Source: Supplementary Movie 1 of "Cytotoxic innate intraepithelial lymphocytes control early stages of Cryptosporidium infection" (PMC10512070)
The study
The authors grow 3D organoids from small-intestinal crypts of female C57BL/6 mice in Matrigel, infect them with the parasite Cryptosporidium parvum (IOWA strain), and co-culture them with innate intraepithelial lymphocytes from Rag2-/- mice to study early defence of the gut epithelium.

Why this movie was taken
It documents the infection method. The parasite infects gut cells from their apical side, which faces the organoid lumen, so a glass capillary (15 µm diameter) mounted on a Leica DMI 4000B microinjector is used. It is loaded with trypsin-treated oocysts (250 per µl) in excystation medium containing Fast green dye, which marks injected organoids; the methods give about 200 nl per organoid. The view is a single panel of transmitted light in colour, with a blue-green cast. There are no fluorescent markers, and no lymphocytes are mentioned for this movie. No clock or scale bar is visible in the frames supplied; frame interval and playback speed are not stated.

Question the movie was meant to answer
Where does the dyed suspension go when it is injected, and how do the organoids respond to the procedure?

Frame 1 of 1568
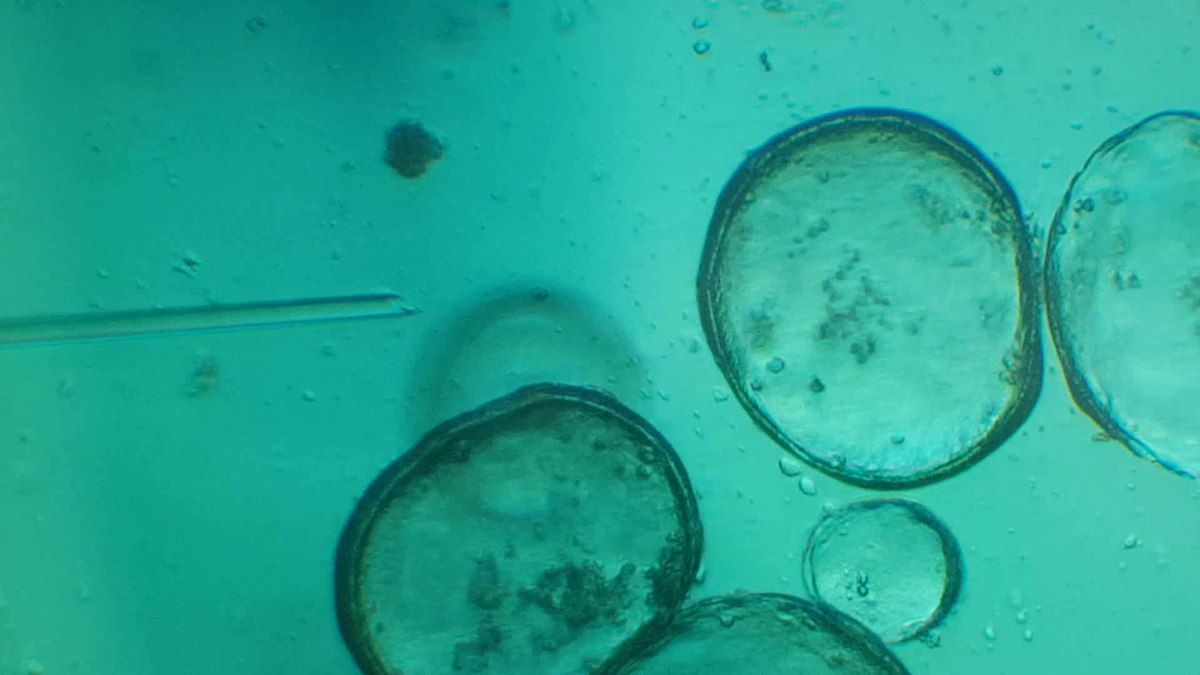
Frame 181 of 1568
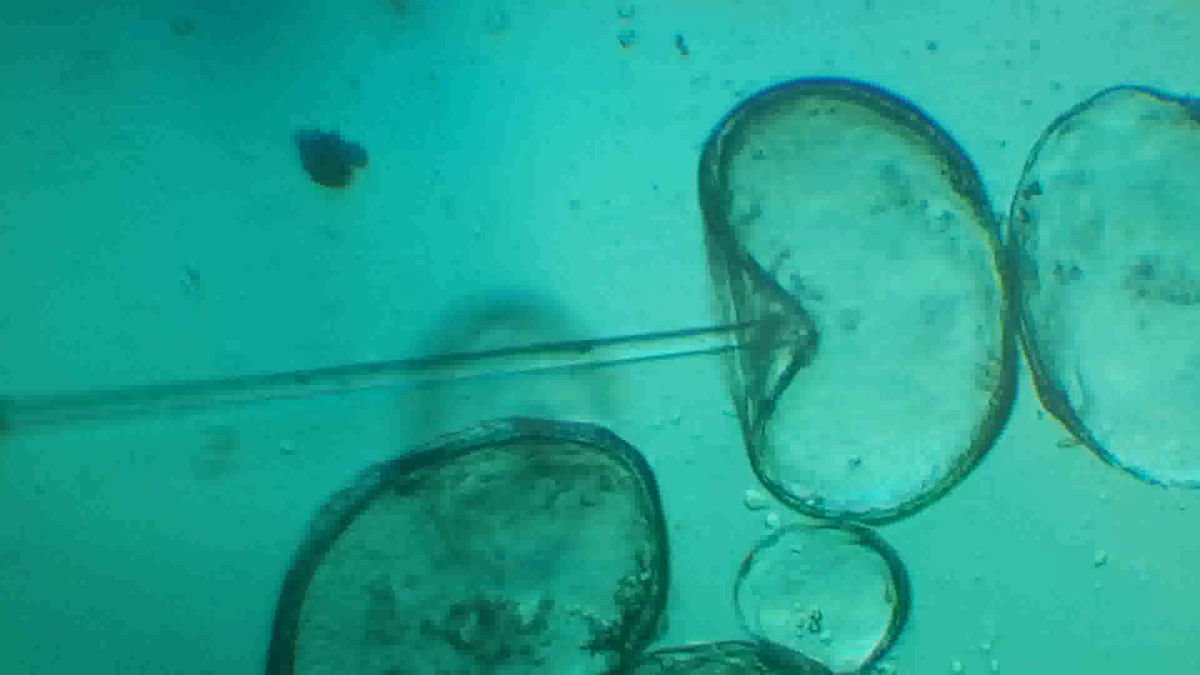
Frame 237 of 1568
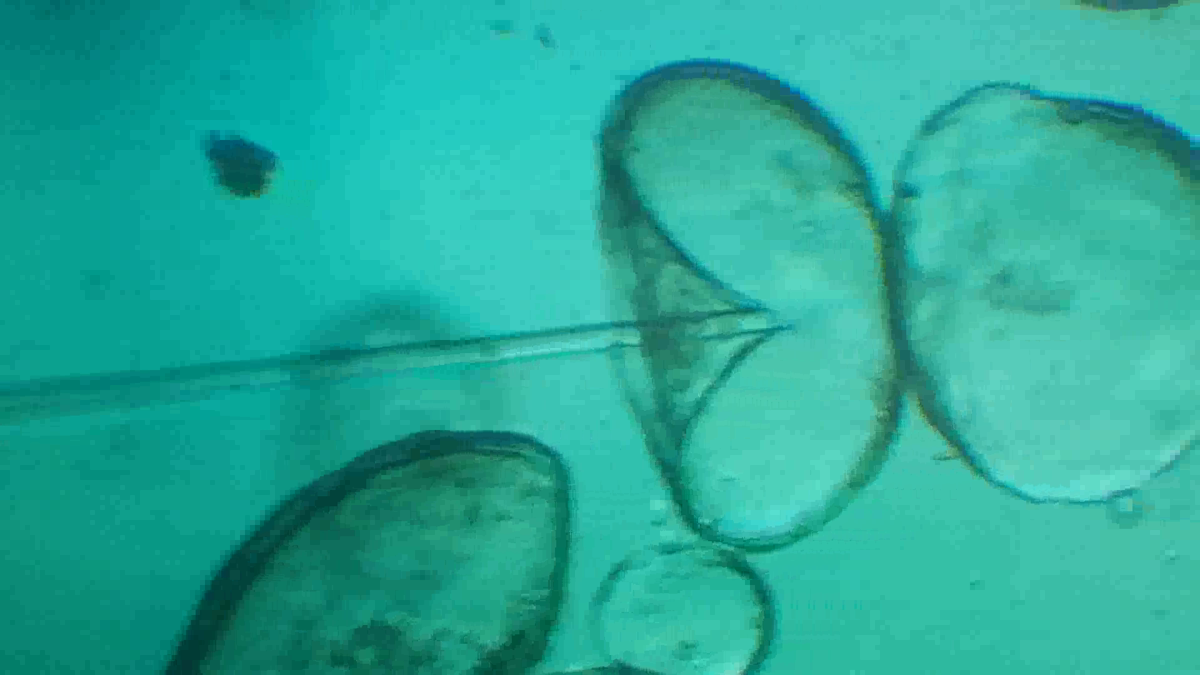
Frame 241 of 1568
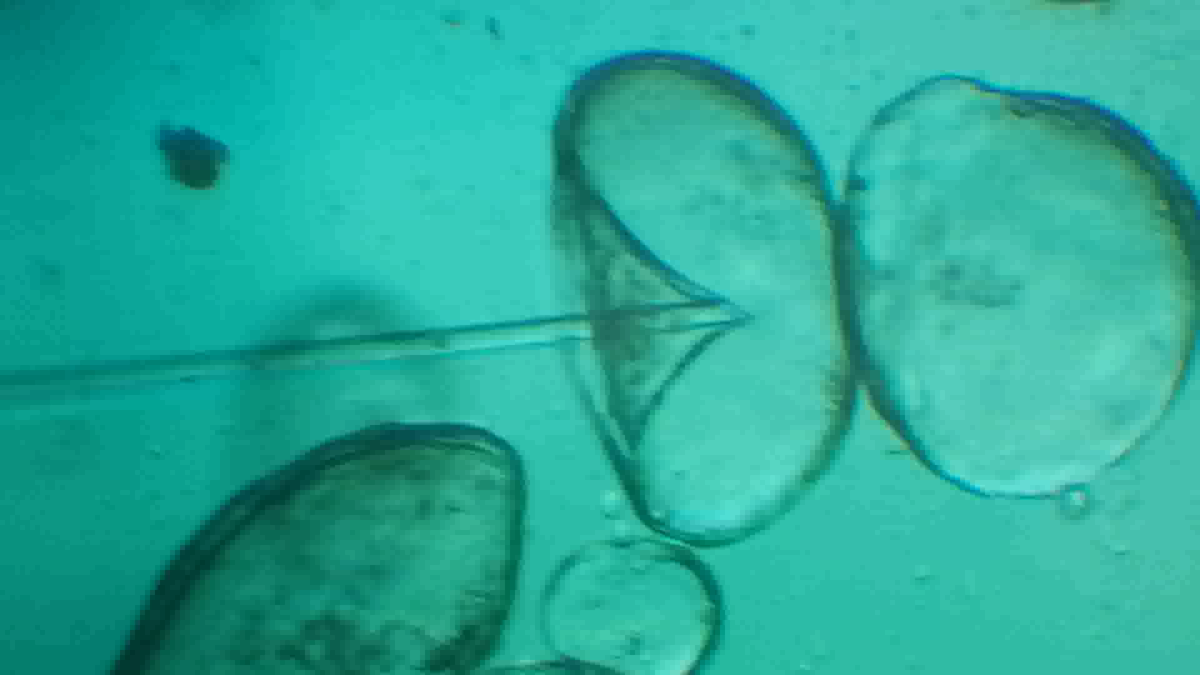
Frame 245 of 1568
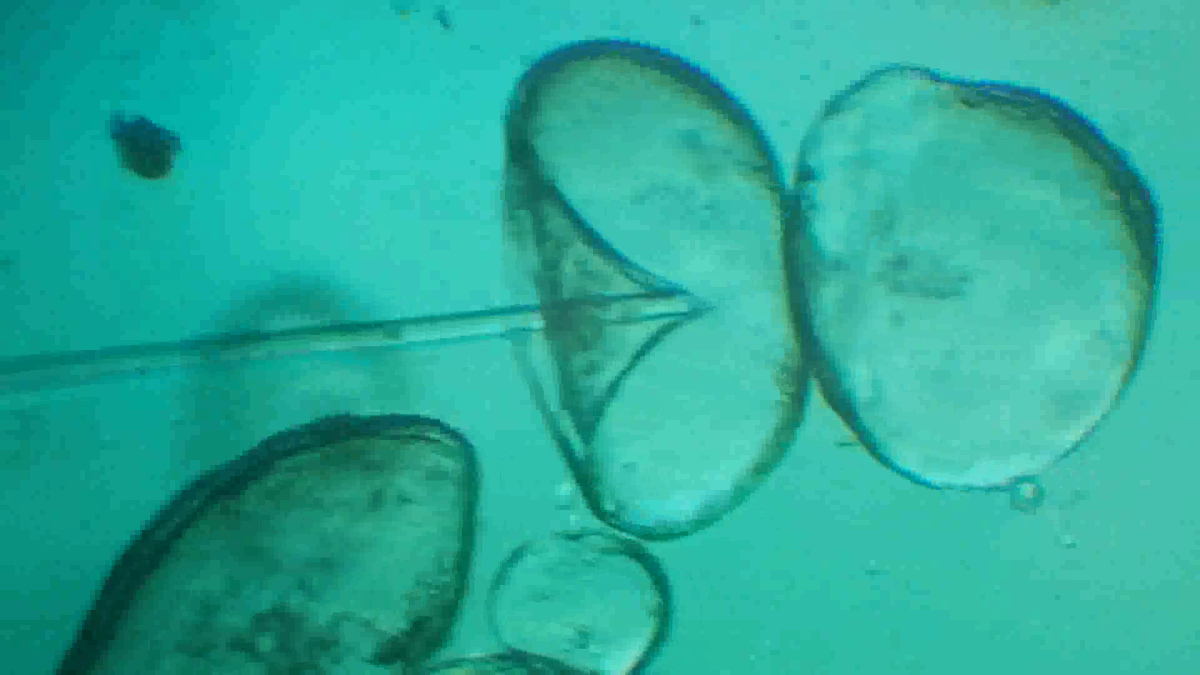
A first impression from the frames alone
The bevelled capillary mouth may aim parasites at one side of the lumen. Seen: the glass ends obliquely, with one edge shorter than the other (clearest in frame 1). The first clear dye cloud (805-853) is centred toward the shorter-edge side, not symmetrically about the tip. From about 939 the fine specks collect on that same side between tip and far wall, while equally dyed fluid on the other side stays almost free of them. By 1252-1445 the deepest dye lies partly on the speck-poor side, so dye and specks have separated. Inference: an oblique mouth would deflect the weak outflow, and particles would stay where they land while dye diffuses. Dye would then mark an injected organoid without showing which epithelium met the parasite. Some debris already lay on the speckled side before dye arrived, so part of the pattern is older material.

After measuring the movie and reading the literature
Slanted needle tip releases specks mostly one way
In one filmed mini-gut, 28 of 39 specks tracked as they left a slant-cut glass needle headed to the side its opening faces, while the dye injected with them evened out; whether the slant caused this was not tested.

What cannot be tested comes first. The claim that the cut of the glass aims parasites needs the bevel rotated or a flat tip, depth imaging, and labelled parasites. This paper has one movie, with one organoid, one capillary and one bevel direction. Cause, speck identity and any effect on infection are therefore untested.

The authors fill organoids from inside with parasite suspension plus a dye marking which were injected. Here the mouth faces about 50 degrees off the capillary axis, toward the shorter edge. The first dye leans that way: before the red channel clips it peaks 20-40 degrees off the axis and is over twice as strong at +40 as at -40 degrees, while lumen depth differs by 1-3%. Later it evens out, to a ratio of 1.02-1.08. It does not become deepest on the speck-poor side, as the first reader thought.

Specks followed frame to frame give the best evidence for aiming. Of 39 tracks starting at the mouth, 28 head to the side it faces and 11 to the other, with a mean of 37 degrees; other thresholds give 33 of 45 and 22 of 28, both 46 degrees. Before specks appear the procedure finds one track, and fake mouths give one to five.

Other measurements weaken the claim. Old debris already favours that side, 14.5 to 4.7. Above this, the forward window gained 4.1 against 5.7 specks at frames 990-1046, and 10.3 against 7.9 at 1120-1290: nearly even. That window misses specks sent sideways or back, which the tracks include, so the two are not the same measure. Close to the axis the other side had more. The fan is broad, perhaps two-lobed, and speck speed does not fall as a simple source predicts. The striking late ratio of about four to one arises after release has almost stopped, as detections on the other side halve; drift or focus may do that. Specks are still moving, so 'stay where they land' fails.

I judge bevel steering the likeliest main cause of the one-sided release, at about 0.6. Lumen shape and a partly blocked mouth are the main rivals. That diffusion and stirring even out the dye is inferred.

The paper's text and Figures 2 and 3 do not discuss this. Supplementary Figure 3, which shows labelled parasites in organoids, could not be opened. The nearest paper opened, PMC8779378, reports dye lingering near a capillary tip and bacteria on the lower wall; what remains new is direction relative to a slanted mouth. An epidural trial found no bevel effect.

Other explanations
(1) Lumen geometry as main cause, about 0.15. For: lumen centre is about 37 px to the + side of the tip axis; the + wall is farther at 90 deg (352 vs 307 px, frame 853). Against: walls equal at +/-47 deg (298 vs 296), depth differs 1-3%; far specks drift outward on both sides.
(2) Partly blocked or split mouth, about 0.15. For: the fan looks two-lobed, one group near the axis and one to the side. Against: none measured.
(3) Focus, tilt or an out-of-plane bevel, about 0.10. For: no z information; late loss on the - side could be defocus. Against: specks and debris on the - side are detected.
(4) Old debris as sole cause, under 0.05. For: 14.5 vs 4.7 detections before specks arrive, so it makes much of the static picture. Against: it gives 1 track from the mouth, vs 39.
(5) Late drift, not exclusive, about 0.7 that it made much of the final 4:1 pattern. For: only 2 emissions after 1290 while specks still move and - counts halve. Defocus not excluded.

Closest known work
Nearest opened: PMC8779378 (passages): capillary perfusion of one human intestinal organoid with dye and of others with E. coli; dye enters a volume next to the tip and needs convective mixing; E. coli lie mostly on the lower wall. Same: local, poorly mixed delivery and particles not evenly spread. Left as new: direction relative to a bevelled mouth, and dye compared with particles in the same injection.
PMC4904617 (opened, passages): bevel direction had no effect on spread in 210 caudal epidural injections; same question, very different scale, opposite outcome.
PMC13598651 (opened, passages): beads microinjected into gastric organoids; no bevel mention in passages seen.
PMC7758878 (opened, passages): review of Cryptosporidium organoid models, citing Heo et al. microinjection; no intraluminal distribution in passages seen. Heo et al. not read (guessed id not in the collection).
PMC3478193 (abstract only): ink with bevelled microneedles in mouse cornea.

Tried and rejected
Static counts as proof: rejected, since old debris is already 3:1 and net gain during release is near even. Red dye maps after 853: clipped. Centroids in a check failed (NaN), and its 'core 5%' values are contaminated by wall and debris. Emission count with an asymmetric mask (43 tracks) was repeated with a symmetric one (39). A simple source law for speck speed was not met. 'Deepest dye on the speck-poor side', 'almost free of specks from 939' and 'particles stay where they land' were not upheld. Ten searches of open titles and abstracts found no paper on bevel-directed delivery in organoids.

